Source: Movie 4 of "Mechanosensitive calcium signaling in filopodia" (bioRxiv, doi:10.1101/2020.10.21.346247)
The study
The authors use optical tweezers to pull on single filopodia (thin membrane projections) of cultured cells through a microbead attached near the filopodium tip, and image calcium in the filopodium.

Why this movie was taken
It uses a HEK-293 cell lacking the mechanosensitive channel Piezo 1 and a bead coated with concanavalin A, which binds sugar groups and is not specific for integrins; other experiments use fibronectin beads. Filopodia were induced by expressing mApple-myosin X. The trapped bead holds the filopodium tip region while the stage moves the cell body away, at about 5 nm/s in the general protocol. Left panel: bright field merged with GCaMP6f calcium sensor (green, brighter when calcium rises) and mApple-myosin X (red, usually clusters at filopodia tips). Right panel: GCaMP6f only. The printed clock runs 0 to 208 s over 105 frames, about 2 s apart (the legend says recorded at 2 fps). No scale bar is given. Force values and any time of trap release are not stated for this movie.

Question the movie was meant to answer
What, if anything, happens to the calcium signal in the filopodium and the cell during pulling with this bead coating, and where and when?

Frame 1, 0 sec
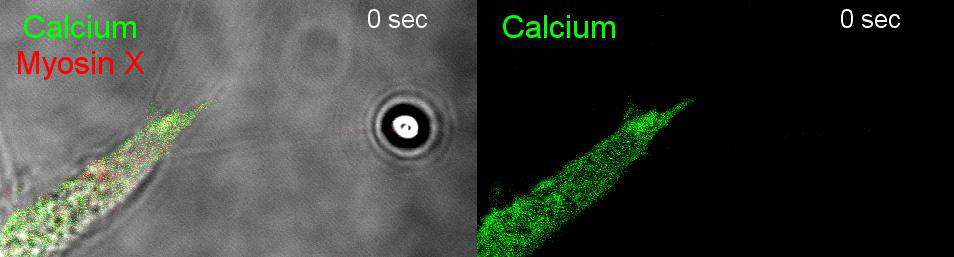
The cell is at rest, with low cytosolic calcium and a bead waiting to load one of its filopodia. This HEK-293 cell extends a tapering process, and from it a filopodium, a membrane tube around bundled actin, appears to run to the bead as a barely visible line in bright field. Myosin X normally walks along such bundles to the tip, where it can link actin to integrins. Here its signal is sparse, mostly within the process, with at most a trace near the bead.

Concanavalin A grips mannose-rich sugars on many surface glycoproteins, so the pull should load the membrane and whatever glycoproteins it catches, integrins possibly among them, rather than an integrin–actin linkage specifically. With Piezo 1 missing, any calcium rise would need another source, such as other stretch-sensitive channels, voltage-gated channels or internal stores.

GCaMP6f is dim and grainy throughout the cytoplasm, with no sharp hotspot or wave. It is somewhat brighter near the end of the process and in patches farther back, but a single intensity sensor also reports thickness and sensor amount, so these are probably not local calcium signals. The filopodial shaft shows no detectable signal, perhaps because so thin a tube holds little sensor. This frame is the baseline for later changes.

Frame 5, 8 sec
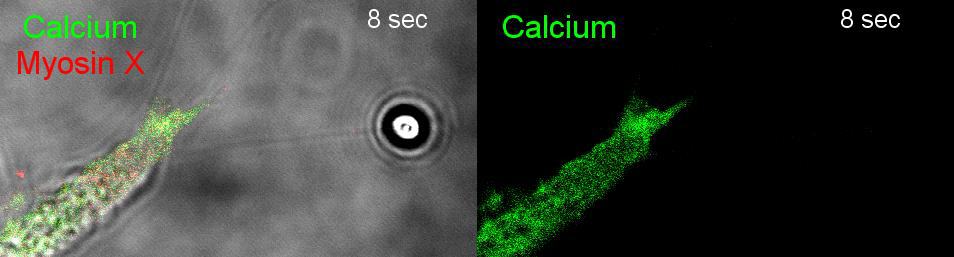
The cell shows no calcium response yet: GCaMP6f stays dim and grainy through the process, with no wave or lasting rise. At the protocol's roughly 5 nm/s, 8 s of pulling would move the cell only about 40 nm, so the filopodium has probably gained little tension, and this is still effectively baseline.

The filopodium now reads more clearly as a thin, straight line from the process to the bead, supporting the attachment inferred earlier. A few sensor specks lie along its outer part, too faint and scattered to call a calcium signal.

The end of the process broadens gradually, with small lobes filling on both flanks. This could be actin-driven protrusion carrying sensor-filled cytoplasm outward, although a slight focus change could contribute. The brightness there follows this thickening and is not evidence of calcium entry. A myosin X cluster appears beside the cell, far from the bead, perhaps at the tip of another filopodium; none builds up at the bead.

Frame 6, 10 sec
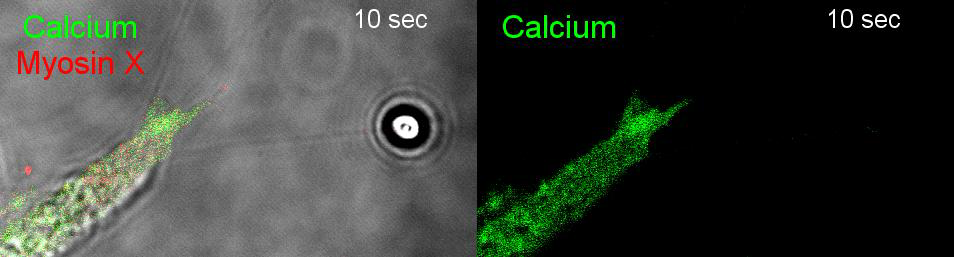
The cell still shows no calcium response. GCaMP6f in the process keeps the same dim grain, brightest at its thickened end, and the few specks along the outer filopodium remain scattered and no stronger than flicker. The filopodium still runs straight to the bead, but only about 10 nm of further pull is expected in 2 s at the protocol's rate, so this quiet says little yet about whether the cell can respond to tension without Piezo 1.

Myosin X is more informative. A small cluster stays just ahead of the pointed lobe, as it did at 8 s, probably marking the tip of a second filopodium too thin to show its own sensor signal. The cluster beside the cell has shifted slightly toward the process while the process end held still. A free filopodium swinging sideways could do this, as could a moving vesicle or fragment; one step cannot distinguish them. Near the bead, myosin X remains only a trace.

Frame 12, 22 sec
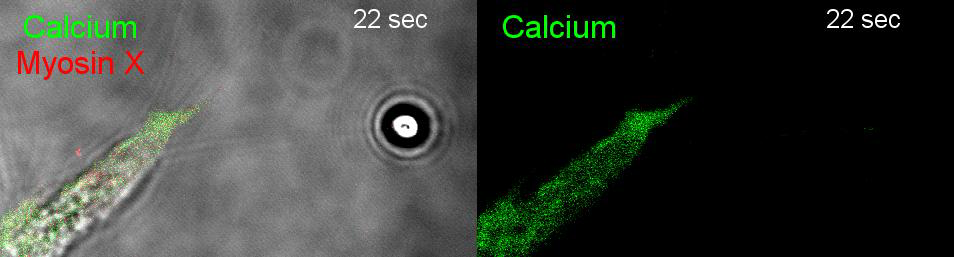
The cell reshapes its edge but still shows no calcium rise. The short upper lobe at the process end shrinks steadily and is nearly gone by 22 s, while the pointed lobe persists. The flare noted at 8 s was therefore transient, probably local actin protrusion followed by retraction, though focus may contribute. Farther back, a side lobe fills out through about 18 s, and its stronger GCaMP6f signal probably reflects more sensor-filled cytoplasm. At 22 s the sensor looks dimmer throughout the cell, the opposite of calcium entry, and one dim frame could be focus or detection.

The myosin X cluster beside the cell travels steadily toward the process end, about one bead diameter in 12 s. This directed path argues against random jitter and fits a filopodium tip sweeping or extending, or a carried vesicle.

The loaded filopodium still reaches the bead, with only scattered sensor specks. Roughly 60 nm of further pull, if the protocol's rate applies, has evoked no visible response.

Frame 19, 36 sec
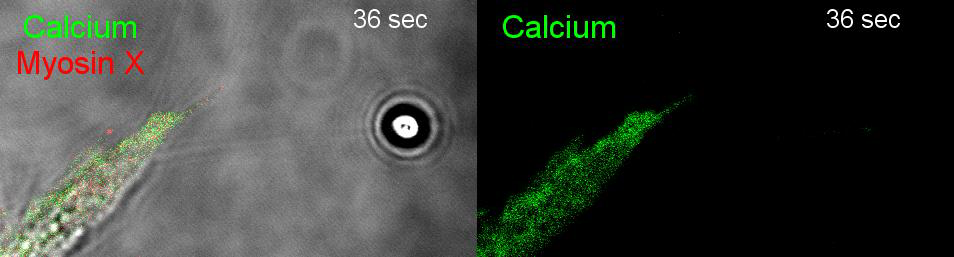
The cell sends a bulge of cytoplasm forward along one flank of its process, but calcium still does not rise. The side lobe travels toward the process end from 22 to 36 s, covering more than a bead diameter, and the edge fills in behind it. This is probably a lateral wave of actin protrusion, as in the travelling ruffles of other cells, although cortical contraction pushing cytoplasm forward could look similar. The brighter GCaMP6f patches move with the lobe, so they report thickness better than calcium entry.

The lobe gains on the detached-looking myosin X cluster, and by 36 s the cluster sits just off its tip. That strengthens the idea from 22 s that the cluster marks a filopodium tip, probably one carried by this lobe.

The pointed lobe thins to a narrow projection while the myosin X at its tip holds position, so cytoplasm seems to drain from around a persistent filopodium. In the loaded filopodium, a faint GCaMP6f speck now recurs at the bead's near edge in most frames, so some sensor probably sits at the tip. It does not brighten further after perhaps 180 nm of pull at the protocol's rate, and the shaft shows only scattered grains.

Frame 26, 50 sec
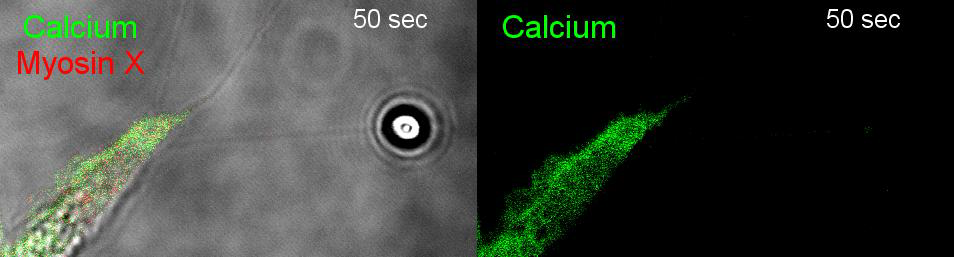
The cell keeps sending protrusions along the same flank, still without a clear calcium rise. The travelling lobe flattens into the process end by about 44 s, and a second lobe spreads behind it through 50 s. This repetition favours recurring actin ruffles over one surge of cytoplasm. GCaMP6f strengthens gradually into a band inside the dimmer new fringe, as expected if a thick fold borders a thin sheet. A small calcium rise cannot be excluded, but no wave starts from the bead side.

The lobe reaches the free myosin X cluster at about 38 s, and the cluster is no longer distinct from 40 s, so it has probably merged with the edge or left focus.

A long, curved fibre becomes visible ahead of the pointed lobe, probably revealed by a focus shift rather than new growth. It seems to run beyond the myosin X there, so my earlier reading of that cluster as a filopodium tip is doubtful. The loaded filopodium stays straight, with only faint specks, after perhaps 250 nm of pull.

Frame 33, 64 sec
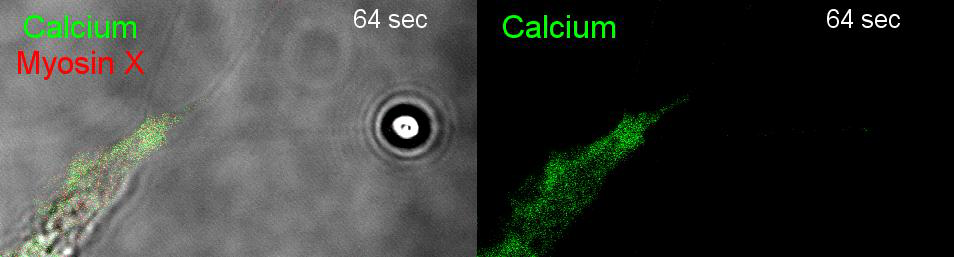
The cell still mounts no calcium response, although perhaps 320 nm of pull has accumulated at the protocol's rate. GCaMP6f instead fades across the whole process from about 60 s. The filopodium and curved fibre also blur by 64 s, so a focus shift is a likelier cause than a real fall in calcium, with bleaching possible.

The second lobe swells into a blunt shoulder by about 56 s, then creeps forward more slowly than the first. The flank ahead of it sinks inward, leaving a narrow neck behind a compact, sensor-rich end. Local actin retraction or cortical contraction between two protruding regions could produce this shape. The brighter patches follow these thick regions, again favouring cytoplasmic volume over calcium.

In the loaded filopodium, one faint GCaMP6f speck recurs at the bead's near edge, and others line up along the outer shaft. Some sensor therefore probably reaches the tip, but its signal stays near flicker. Myosin X forms no lasting cluster there.

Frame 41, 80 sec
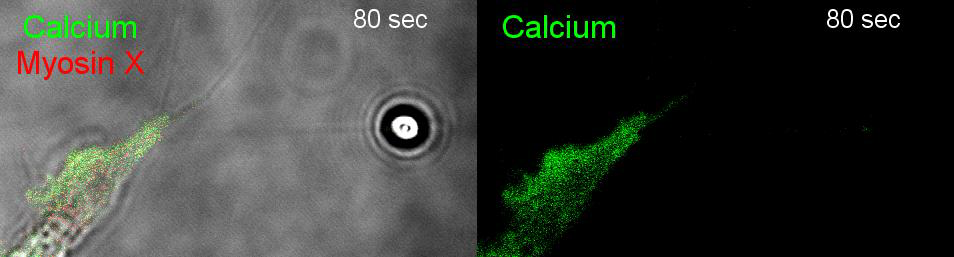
The cell renews its flank protrusions while calcium stays flat, after perhaps 400 nm of pull at the protocol's rate. By 70 s a dim, thin sheet spreads ahead of the shoulder and another opens farther back. The front sheet then thickens into a sensor-rich lobe by 78–80 s, and the rear one gains a brighter rim. Thin sheet first, thick fold later fits actin-driven ruffling with cytoplasm filling in or the edge folding back. The local GCaMP6f gain follows that shape change, so it probably reports thickness, though a small calcium rise could hide within it. The partial recovery after 64 s favours focus over bleaching for the earlier fade.

The process end slims into a taper as the neck behind it fills, so cytoplasm may be redistributing toward the flank. Beyond it, the pointed lobe is now a fine, sensor-containing thread leading into the curved fibre, which is therefore probably a filopodium.

In the loaded filopodium, the GCaMP6f speck beside the bead still recurs in place. It is a little stronger than at 36 s, but it flickers and does not spread along the shaft. It probably marks sensor held at the tip rather than a calcium rise.

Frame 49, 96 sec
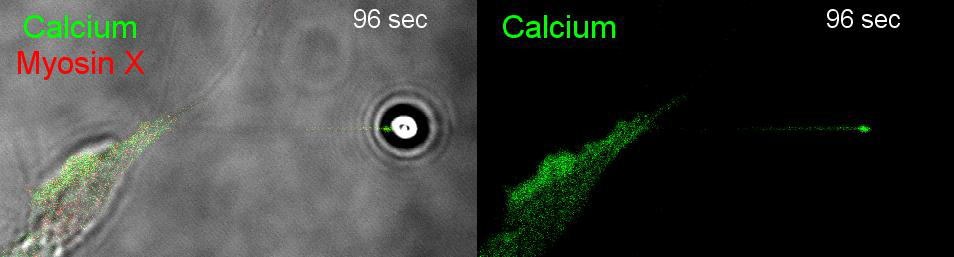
The loaded filopodium now produces the first clear calcium signal, even though the cell lacks Piezo 1. Its tip still shows only the faint resting speck at 90 s. By 92 s GCaMP6f is intense beside the bead and lights nearly the whole shaft. At 94 and 96 s the shaft fades, first and most strongly toward the cell, while the tip stays bright. This tip-high gradient suggests calcium entering near the bead and spreading inward while pumps and buffers remove it, though the rise falls within one 2 s step, which hides its direction of spread. A focus change is unlikely, since the bead looks unchanged.

The process does not brighten, so the rise stays local, probably diluted or cleared before reaching the cell body. The route is unknown: other stretch-sensitive or voltage-gated channels, or a brief membrane leak, could all serve after perhaps 460 nm of pull. Integrin-specific coating is evidently not required, although concanavalin A may still catch integrins.

Meanwhile the flank lobe rounds up and the sheet behind it retracts to a rim, continuing earlier ruffling.

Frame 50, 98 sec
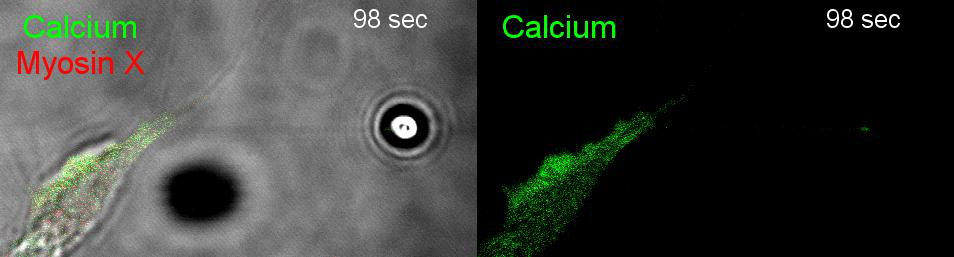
The loaded filopodium clears its calcium almost completely within 2 s. GCaMP6f falls to near background along the shaft, and only a weak spot remains beside the bead, close to the resting speck seen before the rise. The cell's sensor signal barely changes, so this is a local fall rather than lost detection, and the bead's unchanged place and focus also argue against a focus shift.

The signal therefore lasted only a few seconds, fading from the cell side first and at the tip last, which supports entry near the bead. Calcium influx has probably stopped or dropped sharply, through channel closure or eased tension as membrane flows or a bond slips. Pumps in so thin a tube, with diffusion toward the cell, could then empty it quickly. A lasting membrane tear is now less likely, though a leak that reseals is not excluded.

The large blurred object beside the process is probably a loose bead drifting above or below focus. It appears only after the calcium rise, without visibly disturbing the cell.

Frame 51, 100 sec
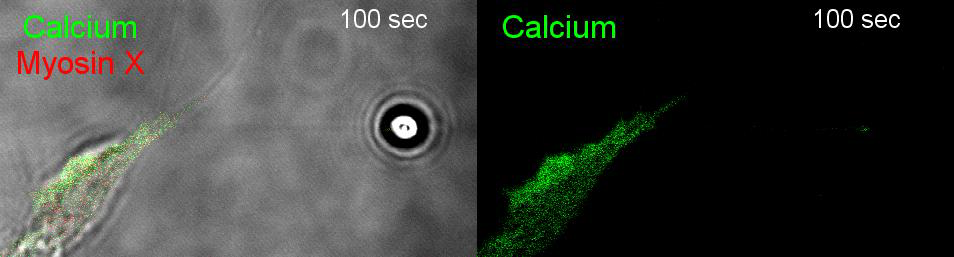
The loaded filopodium has almost returned to its resting calcium level. A weak GCaMP6f speck persists at the bead's near edge, slightly stronger than before the rise, with only scattered grains along the shaft. Calcium entry has not visibly restarted, although the bead still sits at the tip and the protocol would add about 10 nm of pull. The bead does not spring back away from the cell, so a large loss of tension is unlikely. Channel closure followed by removal of calcium fits better than a lasting membrane leak, although a small easing of tension cannot be excluded.

The cell body stays calm, so no delayed wave follows the filopodial signal. The free filopodium ahead of the process keeps its thin thread of sensor, no brighter than its usual frame-to-frame variation.

The loose object has left within 2 s without disturbing the trapped bead, supporting a passing particle rather than anything belonging to the cell.

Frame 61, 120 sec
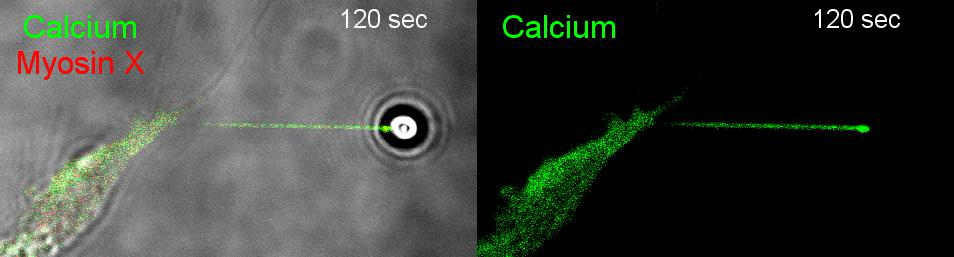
The loaded filopodium fires calcium three more times, so the signal is repeating, now every 6–8 s. GCaMP6f is bright at the tip at 104 s and tapers inward along the shaft, and by 106 s it has mostly cleared, leaving a tip spot. A second event starts at the tip and outer shaft at 110 s, lights most of the shaft at 112 s and is gone by 114 s. A third and stronger one appears at 118 s. It is then steep, far brighter near the bead than near the cell. By 120 s the inner shaft has more than doubled and glows nearly as brightly as the outer part.

The growth from tip-only to whole shaft at 110–112 s, and from a steep to a level profile at 118–120 s, shows the signal spreading from the bead toward the cell. That supports entry near the tip. Return to rest between rises favours channels that open and close repeatedly over a single tear or bond slip. Tension may drive this after perhaps 600 nm of pull, but spontaneous filopodial transients, known in growth cones (PMC3907062), are not excluded.

A loose particle passes at 104–108 s but is absent at the 112 and 118 s events, so it is not needed. The process has brightened only slightly; its flank lobe flattens along the edge as a small new protrusion opens near the neck.

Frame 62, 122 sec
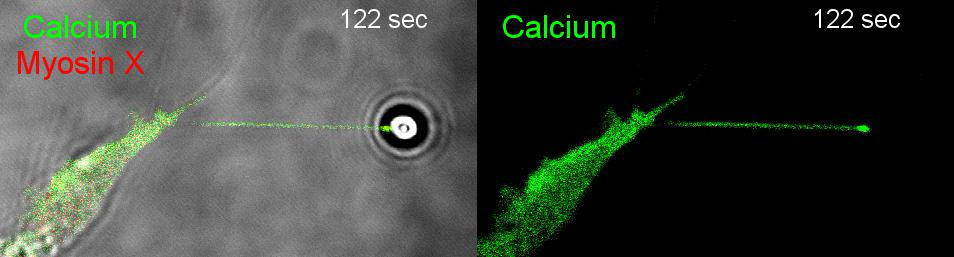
The calcium signal now reaches the cell end of the loaded filopodium, and the process itself brightens. The shaft's profile has reversed since 118 s: the outer part is fading, while the part nearest the cell is now brighter than the outer shaft, although the tip spot stays bright. This fits a pulse that entered near the bead and moved inward over about 4 s.

In the same 2 s step GCaMP6f rises by about 40% in the process, the largest jump so far. The rise is graded, about 70% at the process end nearest the filopodium and about 25% at the rear, and the free filopodium ahead more than doubles. Edge shape and bright-field sharpness hardly change, and the earlier whole-cell fades were not graded this way. A real calcium rise is therefore more likely than focus, though a single intensity sensor cannot exclude a detection effect.

The filopodium's volume is tiny, so spilled calcium alone could hardly fill the process. The arriving pulse may trigger entry across the process membrane or release from stores. The order fits that, but it does not show cause, and a rise starting in the process could also feed the inner shaft.

The small protrusion near the neck extends into a pointed, thin sheet, continuing edge ruffling.

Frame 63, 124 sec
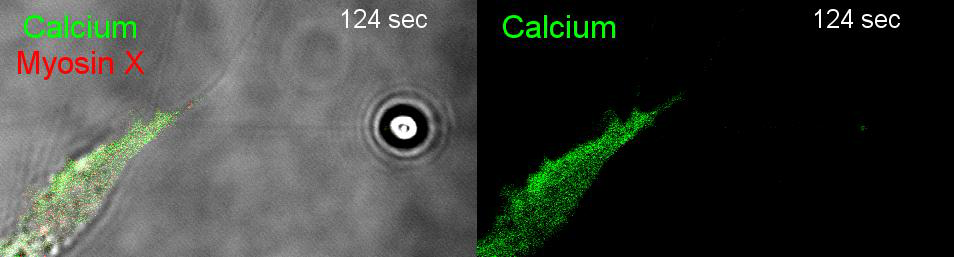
The loaded filopodium ends its strongest and farthest-reaching calcium transient so far. GCaMP6f along the shaft falls from a continuous line to a few grains within 2 s, leaving a weak speck at the bead like the resting one. The event began at 118 s, so the filopodium rose and cleared within about 6 s, as quickly as the earlier ones. Such complete recoveries favour a repeating cycle of channel opening, closure and removal by pumps and diffusion over a lasting leak. The bead is still held and does not spring back, so clearance requires neither detachment nor a visible loss of tension.

The broader brightening in the process is also fading, but more slowly: it drops by about a fifth and stays above its level at 120 s. The fall is largest at the process end and in the free filopodium, the same places that gained most. A graded rise and a graded decay that outlasts the filopodial signal fit a brief calcium rise in the cell that is being cleared. The short duration argues against a sustained store-driven wave, and a detection effect remains possible.

The small sheet near the neck broadens and stays dim, as expected for thin, actin-driven protrusion.

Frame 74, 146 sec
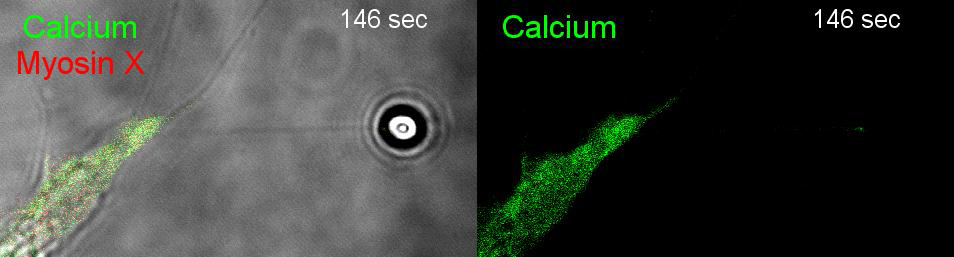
The loaded filopodium stays near rest for more than 20 s, the first long pause since its calcium transients began. The GCaMP6f speck beside the bead persists and settles at a slightly higher level by 130–146 s than straight after the last event. Faint grains come and go along the shaft without joining into a line, so any calcium entry here barely exceeds flicker. The bead is still held and creeps further toward the cell, after perhaps 730 nm of nominal pull. Load is therefore probably still rising while the filopodium is silent, so added distance alone does not evoke steadily stronger signals. The channels may open irregularly, or need time to recover after a burst.

The process shows no new calcium wave, and the brightening seen at 122 s has gone. Its small sheet near the neck withdraws and the end becomes compact, so the brighter GCaMP6f there probably reports thickness. Farther back, the flank edge draws inward, leaving a thin spike by 142–146 s that continues as a fine bright-field line, probably a filopodium or retraction fibre exposed as the ruffle collapsed around it.

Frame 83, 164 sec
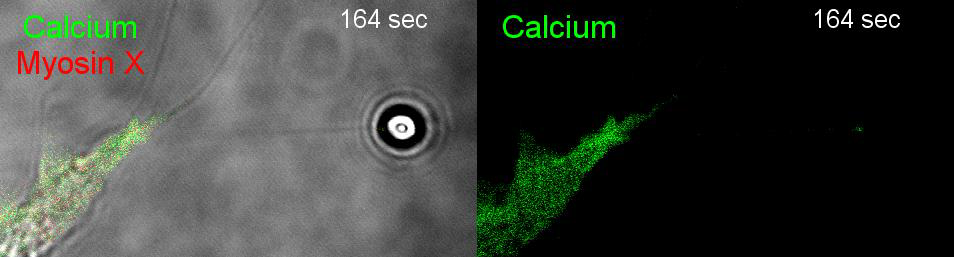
The loaded filopodium resumes its calcium transients after about 30 s of quiet, still without Piezo 1 and with the bead held. A small rise at 154 s lights the tip but only a trace of the outer shaft, and it is back to the resting speck by 156 s. At 158 s a strong event makes the tip intense and the shaft glow with a taper toward the process, again supporting entry near the bead. By 160 s only a weak tip signal and a few grains remain, so this event is as brief as those at 104 and 112 s. It also reaches less far toward the cell than the earlier strong ones. The weak event followed by a strong one suggests that the number of channels opening, or how long they stay open, varies from event to event. The long pause before them argues against a response that simply grows with pulling distance, now perhaps 800 nm. Tension may still set the odds of opening, but that is a guess.

The process does not brighten with the filopodium, so the signal stays local. Along its flank, the thin spike's base gradually fills into a dim triangular sheet, probably actin-driven protrusion advancing along a filopodium or retraction fibre, while the process end narrows.

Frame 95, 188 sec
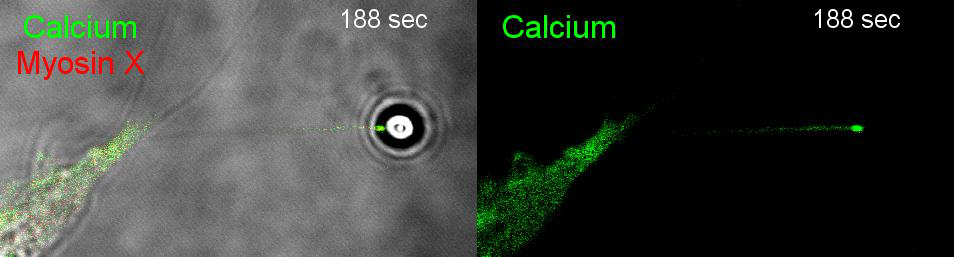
The loaded filopodium is firing calcium transients in a second burst, with events about 6–14 s apart, similar to its first burst. GCaMP6f lights the tip and outer shaft at 168–170 s and is back near the resting speck at 172 s. At 174 s it abruptly lights the shaft almost to the cell. It then fades from the cell side through 178 s, recovers part way along the shaft at 180–182 s, and clears by 184 s. The tip flickers at 186 s and a strong rise follows at 188 s. The partial recovery suggests renewed calcium entry before the first load was cleared, so this event lasts about 8–10 s. Each rise is brightest at the bead and tapers toward the process, so the entry site near the tip probably stays the same.

The intervals are no shorter than those before the pause, so this does not show that event frequency rises steadily with tension, after perhaps 940 nm. Bursts separated by quiet could reflect channel recovery, changing load or spontaneous activity. Full recovery between most events still argues against a lasting leak.

The process never brightens in step, even at 174 s. Its triangular flank sheet shrinks to a blunt remnant with a brighter rim, probably retracting or folding back as earlier ruffles did.

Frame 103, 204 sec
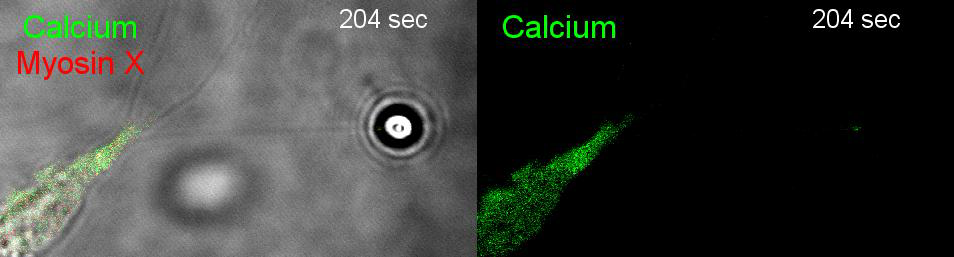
The loaded filopodium finishes one strong calcium transient and fires a smaller one before returning to rest. GCaMP6f stays high at the tip and along the shaft through 192 s, shrinks to the tip and outer shaft at 194 s, and reaches the resting speck at 196 s. At 198 s the tip flares again but lights only the outer shaft; it is weaker at 200 s and back near rest by 202–204 s. The weaker rise stays close to the bead, as expected if calcium enters there and a smaller influx is removed before it spreads far inward.

Events still come closely spaced, but they do not keep growing after perhaps 1 µm of pull, so tension may affect how often channels open more than how much calcium enters. A burst of spontaneous openings would look similar. The bead remains held and the filopodium is still visible, so the quiet does not reflect detachment.

The process shows no matching rise; its flank remnant flattens into the edge, probably completing the ruffle's retraction.

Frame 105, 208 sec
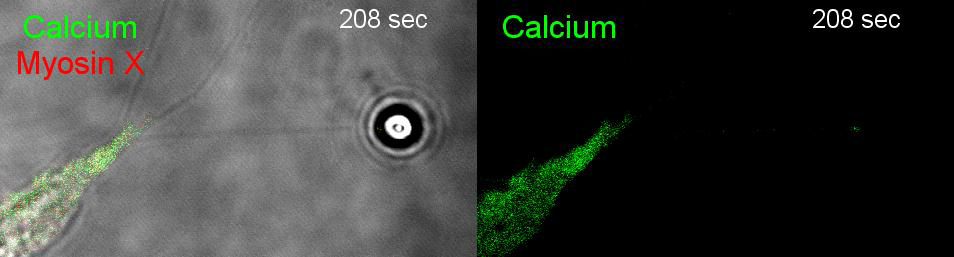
The loaded filopodium ends the movie at its resting calcium level, still attached to the bead. The GCaMP6f speck at the tip dips at 206 s and returns by 208 s, and the few grains along the shaft are no stronger than earlier flicker, so no new transient starts. Quiet after roughly 1 µm of nominal pull again argues that calcium entry does not simply follow distance, though the filopodium's actual tension is unknown. A loose particle leaves the field by 206 s with no calcium response.

Over the whole movie, this Piezo 1-lacking cell stayed quiet for about 90 s, then fired repeated, brief transients in the pulled filopodium. They came in two bursts, at 92–122 s and 154–200 s, and were usually strongest at the bead. The event at 118–122 s travelled along the whole shaft and coincided with a brief, graded rise in the process, probably calcium; the other events stayed local. Another entry route near the tip is therefore likely, and integrin-specific coating is not required. Whether tension triggers these events remains unproven, since the movie has no comparable unpulled filopodium and the free one ahead of the process gives too little signal.

